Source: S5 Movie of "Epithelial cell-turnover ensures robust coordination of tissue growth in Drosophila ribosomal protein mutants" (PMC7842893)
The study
The authors ask how Drosophila Minute mutants, which carry only one working copy of a ribosomal protein gene and have an abnormally long larval period, form their wings. They examine cell division and cell death in the wing imaginal disc, whose pouch region becomes the adult wing blade.

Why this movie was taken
It tests the effect of blocking effector caspases, and so cell death, on wing formation. The discs are RpS3/+ and express the baculoviral caspase inhibitor p35 in the wing pouch (nub-Gal4, UAS-p35). Companion movies show wild-type and RpS3/+ discs without p35. Discs were dissected from white pupae and cultured outside the animal. The signal, shown in grey, is GFP expressed ubiquitously (Ubi-GFP); it reports tissue shape, not p35 or cell death. Several discs lie in one field. Confocal imaging, one frame every 10 min, for over 12 h; no clock or scale bar is visible in the first and last frames.

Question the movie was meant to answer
How do the shape, size and surface of these discs change during culture?

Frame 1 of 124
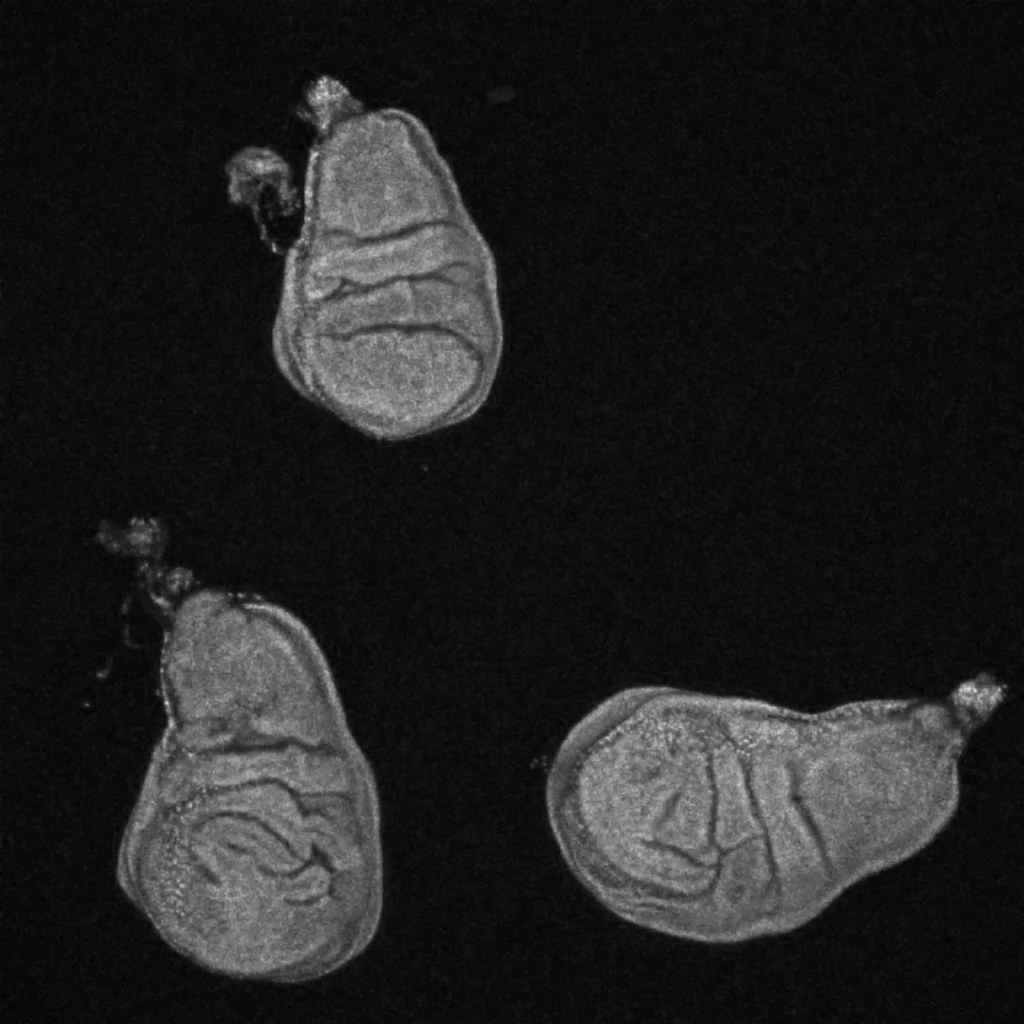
These are three wing imaginal discs, epithelial sacs in which a tall, folded columnar layer faces a thin peripodial layer. The narrow end, bearing a stalk remnant, is the presumptive notum; transverse folds cross the hinge, and the broad rounded end holds the pouch, the future wing blade. In normal development, the ecdysone pulse at pupariation drives eversion: the pouch lengthens and bends along the dorsal-ventral boundary to appose its two surfaces, the hinge folds open, and the peripodial layer contracts and is removed.

With one RpS3 copy, ribosome production is limited and cells compete poorly or die more readily, as known from other Minute work. Here p35 blocks the effector caspases Drice and Dcp-1 in the pouch, so the test is whether tissue form depends on removing cells. Cells that start apoptosis but cannot finish may persist and signal to their neighbours.

All three discs are still uneverted, with compact pear-shaped outlines and intact hinge folds. They already differ: one pouch is smooth, whereas the other two carry irregular extra creases, perhaps from excess or uneven growth, although focal depth and early eversion could contribute. Ubi-GFP shows this architecture but cannot identify dying or rescued cells.

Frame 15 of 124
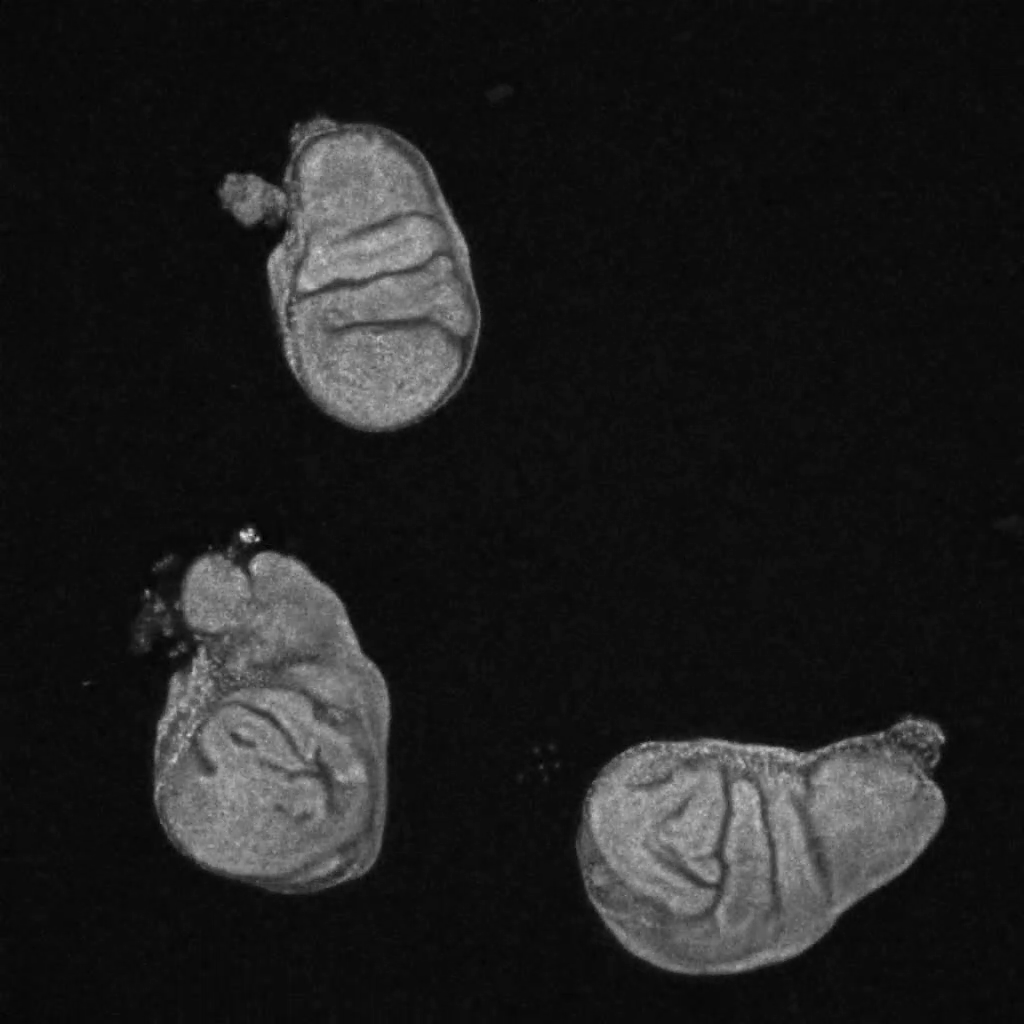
Over about 2 h 20 min, the discs begin to contract and reshape, but none has everted a recognisable wing. All three outlines shorten, and the spaces at the pouch rim narrow as the margin draws in against the columnar tissue. This fits rising tension in the peripodial layer, probably from actomyosin contraction driven by ecdysone, although tilting could also reduce the projected size.

The most creased disc is furthest along. The notch at its stalk end deepens gradually, then faster in the last 50 min, until the notum is split into two rounded lobes. Its proximal hinge folds bend and blur, while granular, bright tissue bunches along one flank, possibly compacted peripodial cells. Local opening of the peripodial layer could release the notum this way, but no tear is resolved.

The extra pouch creases persist in both affected discs, so a passing focal effect is unlikely. The third pouch stays smooth: disc-to-disc variation remains with the caspases blocked.

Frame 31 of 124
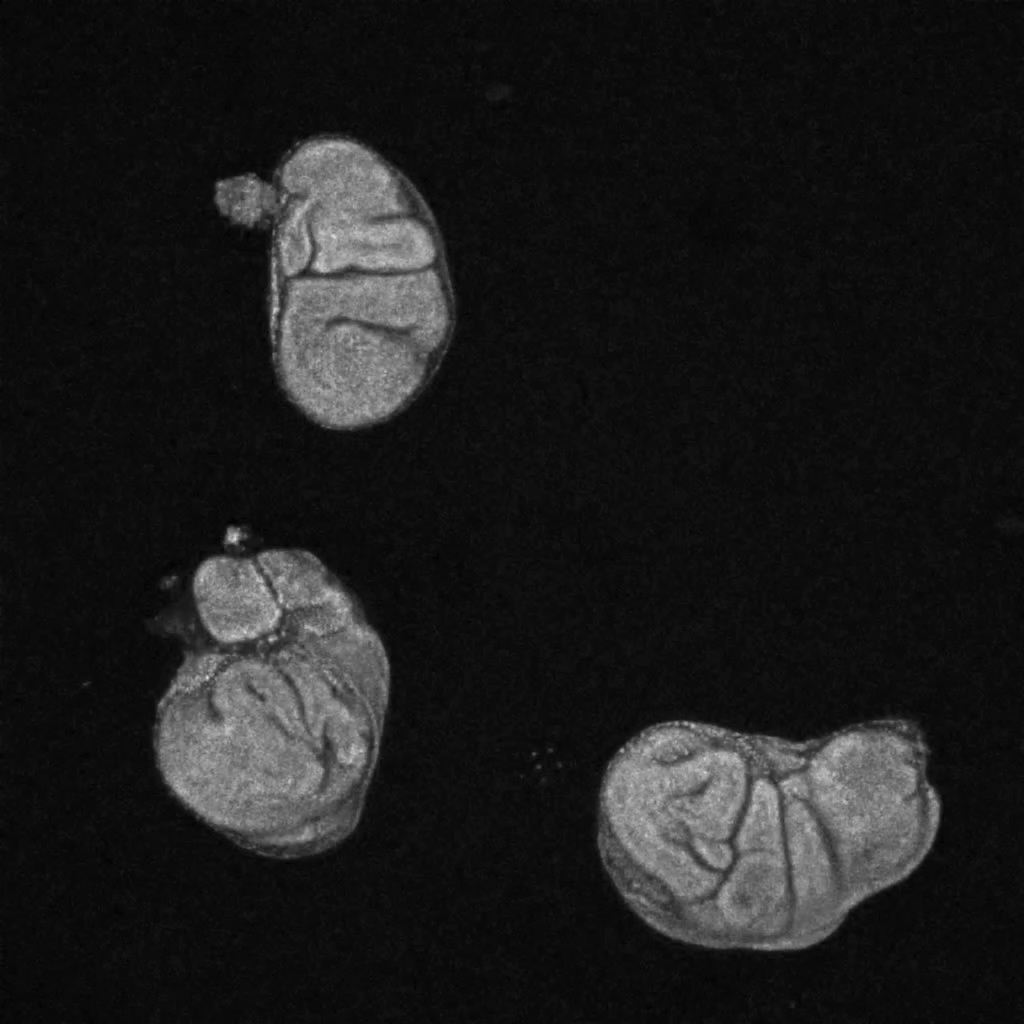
The discs keep contracting and folding, but at about 5 h none has everted a recognisable wing. Tension appears to fall unevenly. In the disc with the longest notum, the flank between pouch and notum draws in, so the disc bends and its hinge folds converge like a fan toward that concave edge. Local peripodial contraction would explain this, though the columnar layer could also be bending actively.

The most advanced disc shortens as its granular tissue gathers into a narrow band between notum and pouch, consistent with retracting peripodial epithelium. The cleft through its notum lengthens steadily, and late on the second lobe subdivides. Its pouch creases shift toward one side, leaving a broader smooth area, but do not flatten.

The smoothest disc narrows; its proximal folds rearrange, and the crease at its pouch border becomes curved. Blocking caspases therefore does not prevent reshaping, but extra pouch folds persist through it. Whether undead cells maintain them cannot be told from Ubi-GFP.

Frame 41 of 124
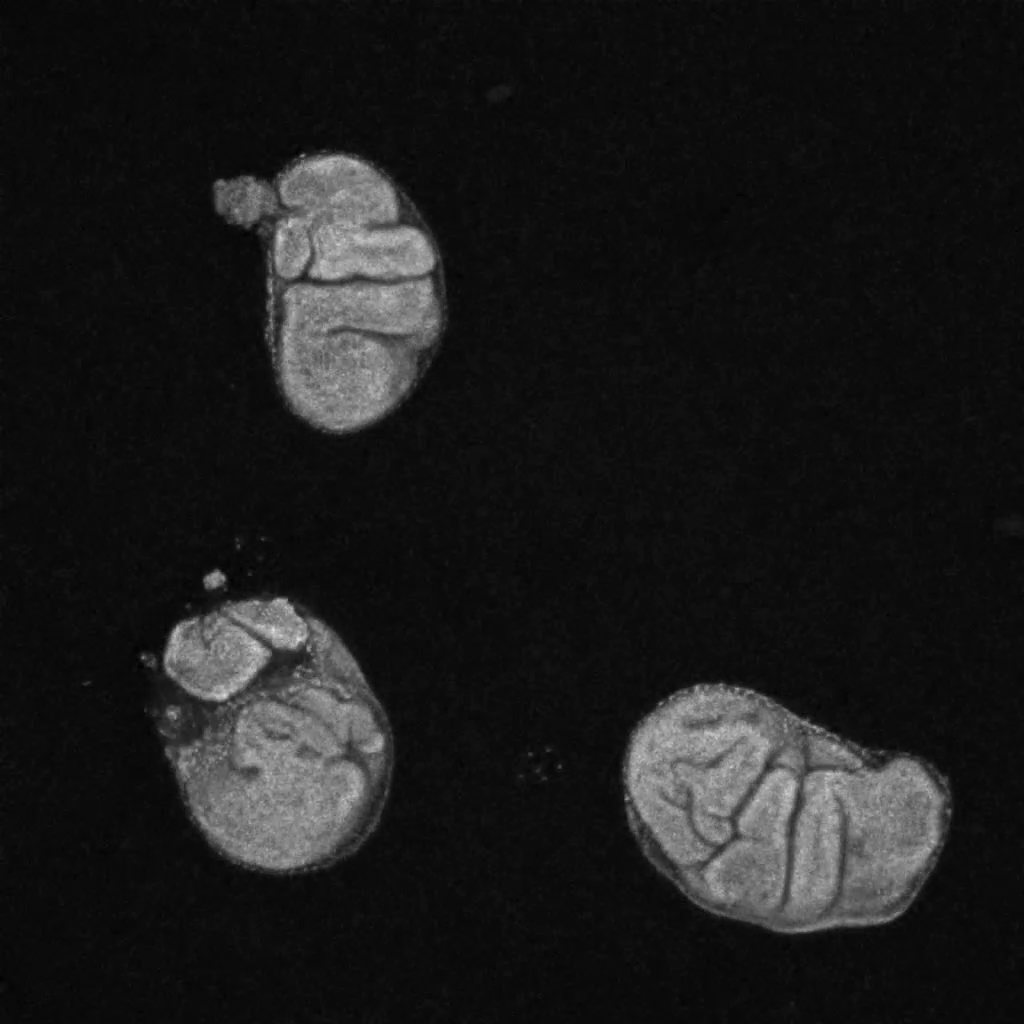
By about 6 h 40 min the discs are still rounding up and folding tighter rather than everting. Their outer layer seems to stay under tension without releasing the pouch. In the long-notum disc, the notum shortens, its ragged end smooths and the waist on both flanks fades. The hinge folds lie more nearly parallel, so the earlier fan-like bend has partly relaxed. The beaded rim along the concave flank probably marks contracted peripodial cells.

In the most advanced disc, the notum lobes tilt and compact while the gap to the pouch opens, scattered with granular cells. This supports local retraction or loss of the covering epithelium, with its far side still enclosed. The pouch creases crowd toward the hinge as the smooth part rounds out.

The smoothest disc shortens mainly at the notum, where a furrow deepens against the hinge; its pouch barely changes. Caspase-inhibited pouches thus keep their folds, although Ubi-GFP cannot show whether undead cells cause this.

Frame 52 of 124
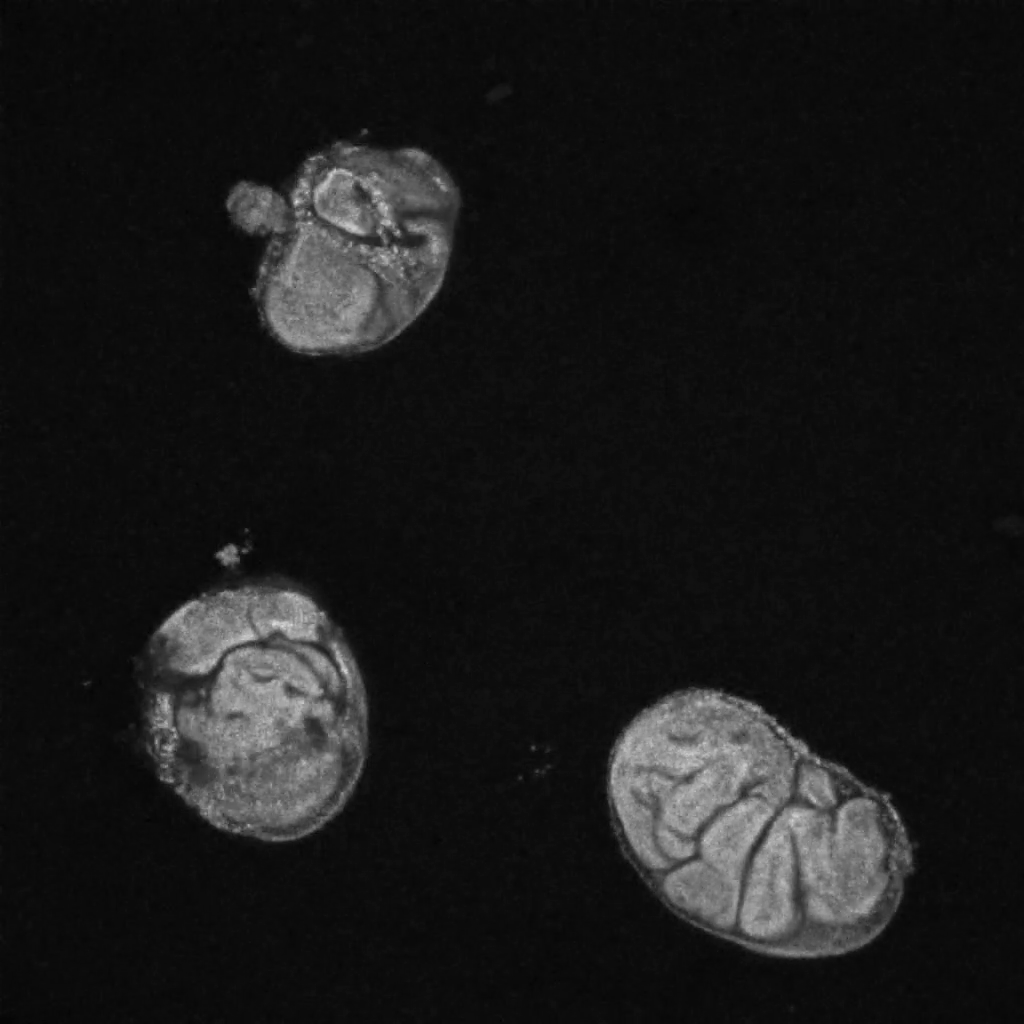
By about 8 h 30 min, the smoothest disc contracts sharply and turns, probably just before it opens. Its notum compacts slowly, then granular cells, probably peripodial epithelium, gather over the notum tip; in other wing discs, myosin II contraction in peripodial cells drives removal of this layer (cited in PMC6035286). Within about 20 min the parallel hinge folds disappear from view, leaving a small bright-edged lobe ringed by granular cells and a rounder, still smooth pouch. The projected area falls by about a fifth in the last 40 min. Released tissue should spread, so tension has probably not been discharged yet, and the folds vanish at least partly because the disc tilts and its peripodial face enters the section. A dark gap beside the granular cells may be the first opening in that layer. No flat, elongated wing has emerged.

In the most advanced disc, the notum spreads into a cap against the creased pouch and the gap between them narrows, so its earlier opening has not yet led to eversion. The long-notum disc shortens, its notum gains a cleft, and its hinge folds converge again toward the concave flank: the earlier relaxation was temporary. Both discs keep their pouch creases.

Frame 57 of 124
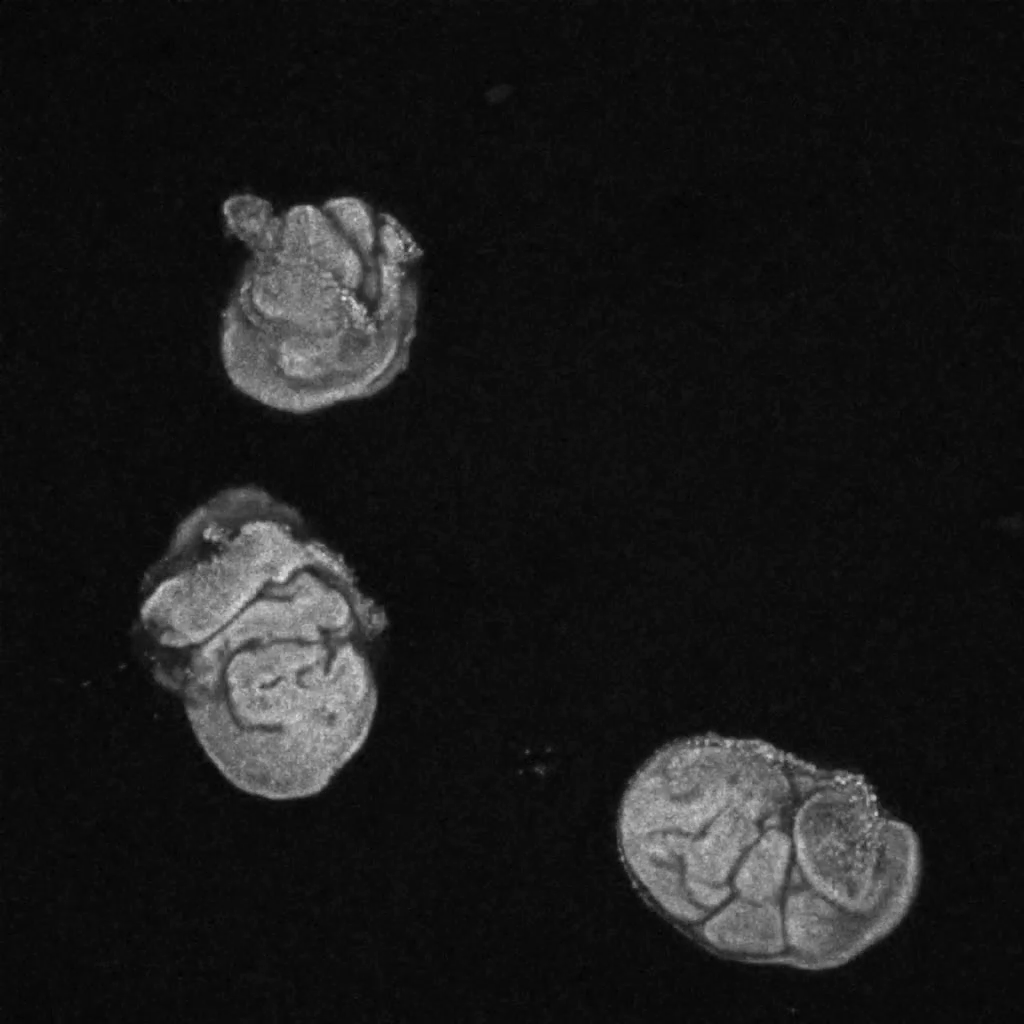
By about 9 h 20 min, the most advanced disc appears to release its pouch, probably as the peripodial layer slips off or tears. The enclosing layer first separates from the pouch's distal end, then within about 10 min withdraws from view there, leaving a clean, rounded pouch edge and granular cells bunched near the hinge. Such speed suggests stored tension being released, though a focal shift may contribute. Over the next 30 min the notum stays tilted while hinge tissue spreads between it and the pouch, and the disc starts to widen in projection after hours of shrinking. Eversion now seems to have begun, so that opening was delayed rather than abortive. The pouch remains rounded and creased, not a flat wing.

In the long-notum disc, granular cells gather over a bright-edged notum lobe and the outline notches there, resembling the smoothest disc shortly before. In the smoothest disc, the granular-lined gap lengthens, and the disc is most compact at about 9 h. The pouch then seems to slide up beside the small lobe while a broad crescent, probably hinge, comes into view below it, so the whole disc appears to be turning over.

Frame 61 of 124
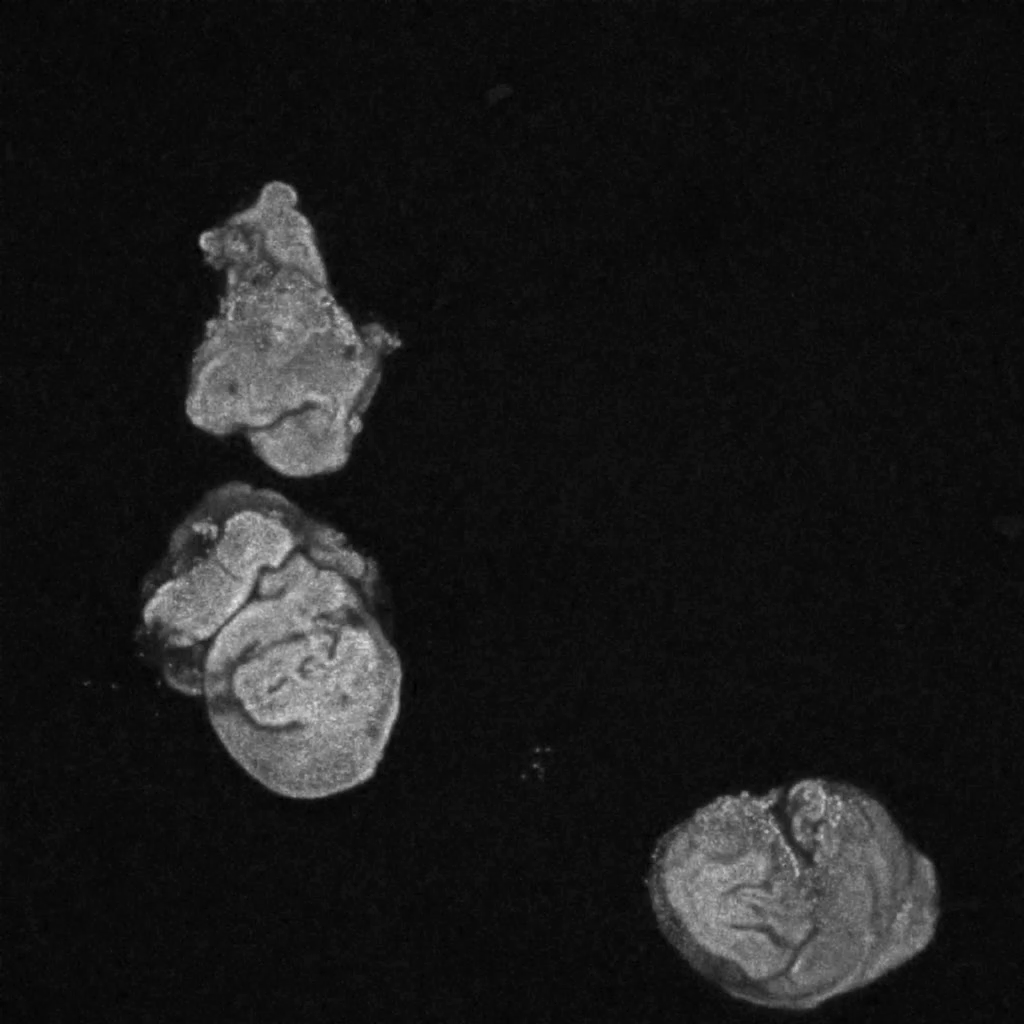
By about 10 h, the smoothest disc appears to be everting: within a single 10-min step its compact lobed body opens into a longer, broad sheet with a lobe projecting beyond it. Over the next 30 min the change is slower, as the narrow end extends and the notch beside the projecting lobe deepens at the other end. The narrow end emerges where the pouch had been sliding up past the small lobe. A companion RpS3/+ disc without p35 turns over in the same way, its pouch swinging to the far side to become the blade, so the narrow end is probably the blade and the broad, notched end hinge and notum. Granular cells now line both flanks, as expected if peripodial epithelium has retracted. The disc lengthens by about a quarter while its projected area rises only slightly, so folded tissue is being freed rather than grown. The result is irregular, not a flat wing blade.

The long-notum disc follows the course predicted by its resemblance to that disc. Granular cells sweep over the notum lobe within 20 min, the hinge folds progressively disappear from view, and a beaded cleft then opens. Its pouch keeps some creases.

In the most advanced disc, the notum cap divides into two lobes while the pouch stays rounded and creased, so its release has not yet become elongation.

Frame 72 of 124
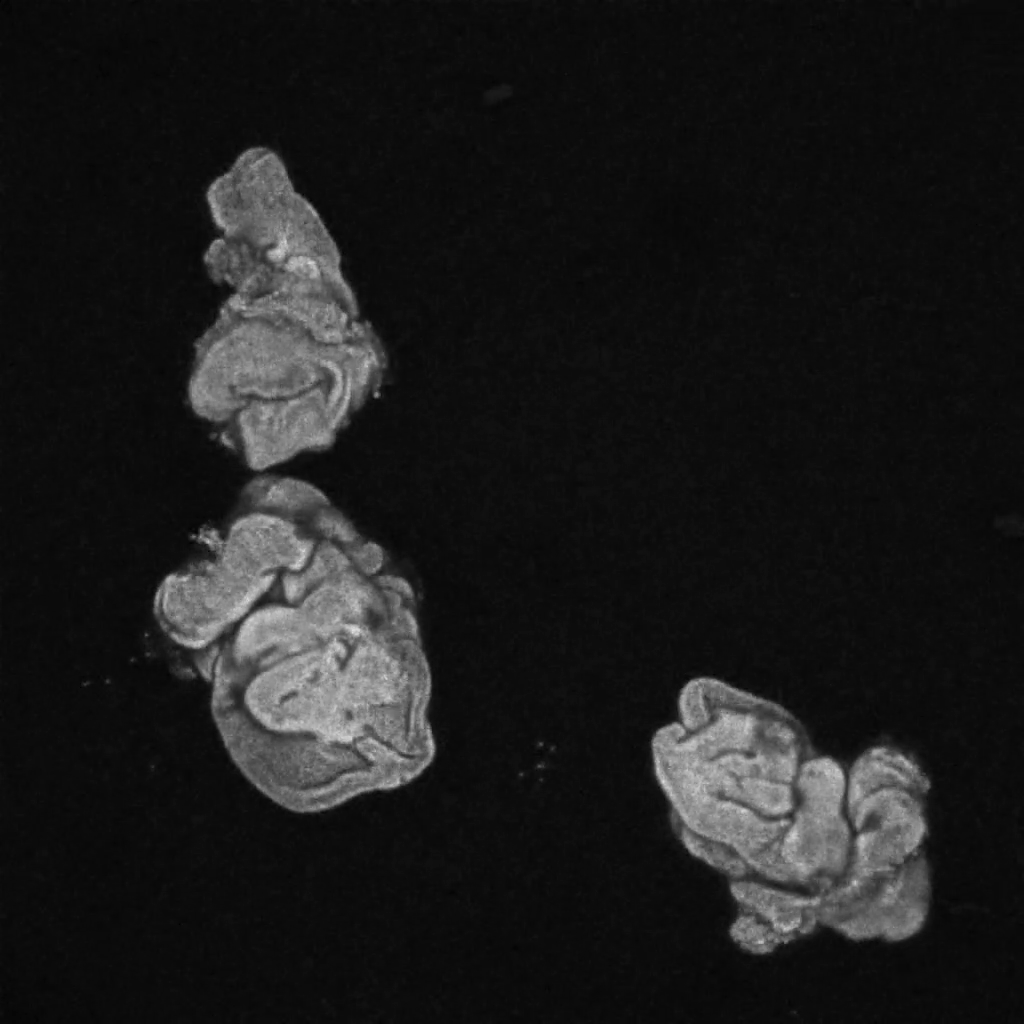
By about 11 h 50 min, the long-notum disc has everted, and it gives the clearest view yet of the peripodial layer opening. Its beaded cleft first widens, with a smooth lobe pushing between the granular lips. Within the next 20 min the folded pouch springs out, leaving granular tissue bunched at its base. This supports the idea that the beaded border is the edge of an opening in the peripodial epithelium. Stored tension could drive the release, but the columnar layer may also push, because pouch shape change in normal eversion relies largely on active cell behaviours within the pouch (PMC11637009). Slower shaping follows: the granular band shrinks back proximally, hinge lobes unfold, and the pouch broadens while its tip curls. Deep pouch creases survive, so they are not simply packing inside the sac.

In the most advanced disc, the released pouch enlarges distally but buckles, forming an infolded crease and angular corner instead of a flat blade. The smoothest disc extends its narrow presumptive blade and draws in its granular flank, while the lobe at the notum end becomes angular and wrinkled. Eversion thus proceeds with caspases blocked, but the two creased pouches come out misshapen; Ubi-GFP cannot say whether undead cells are responsible.

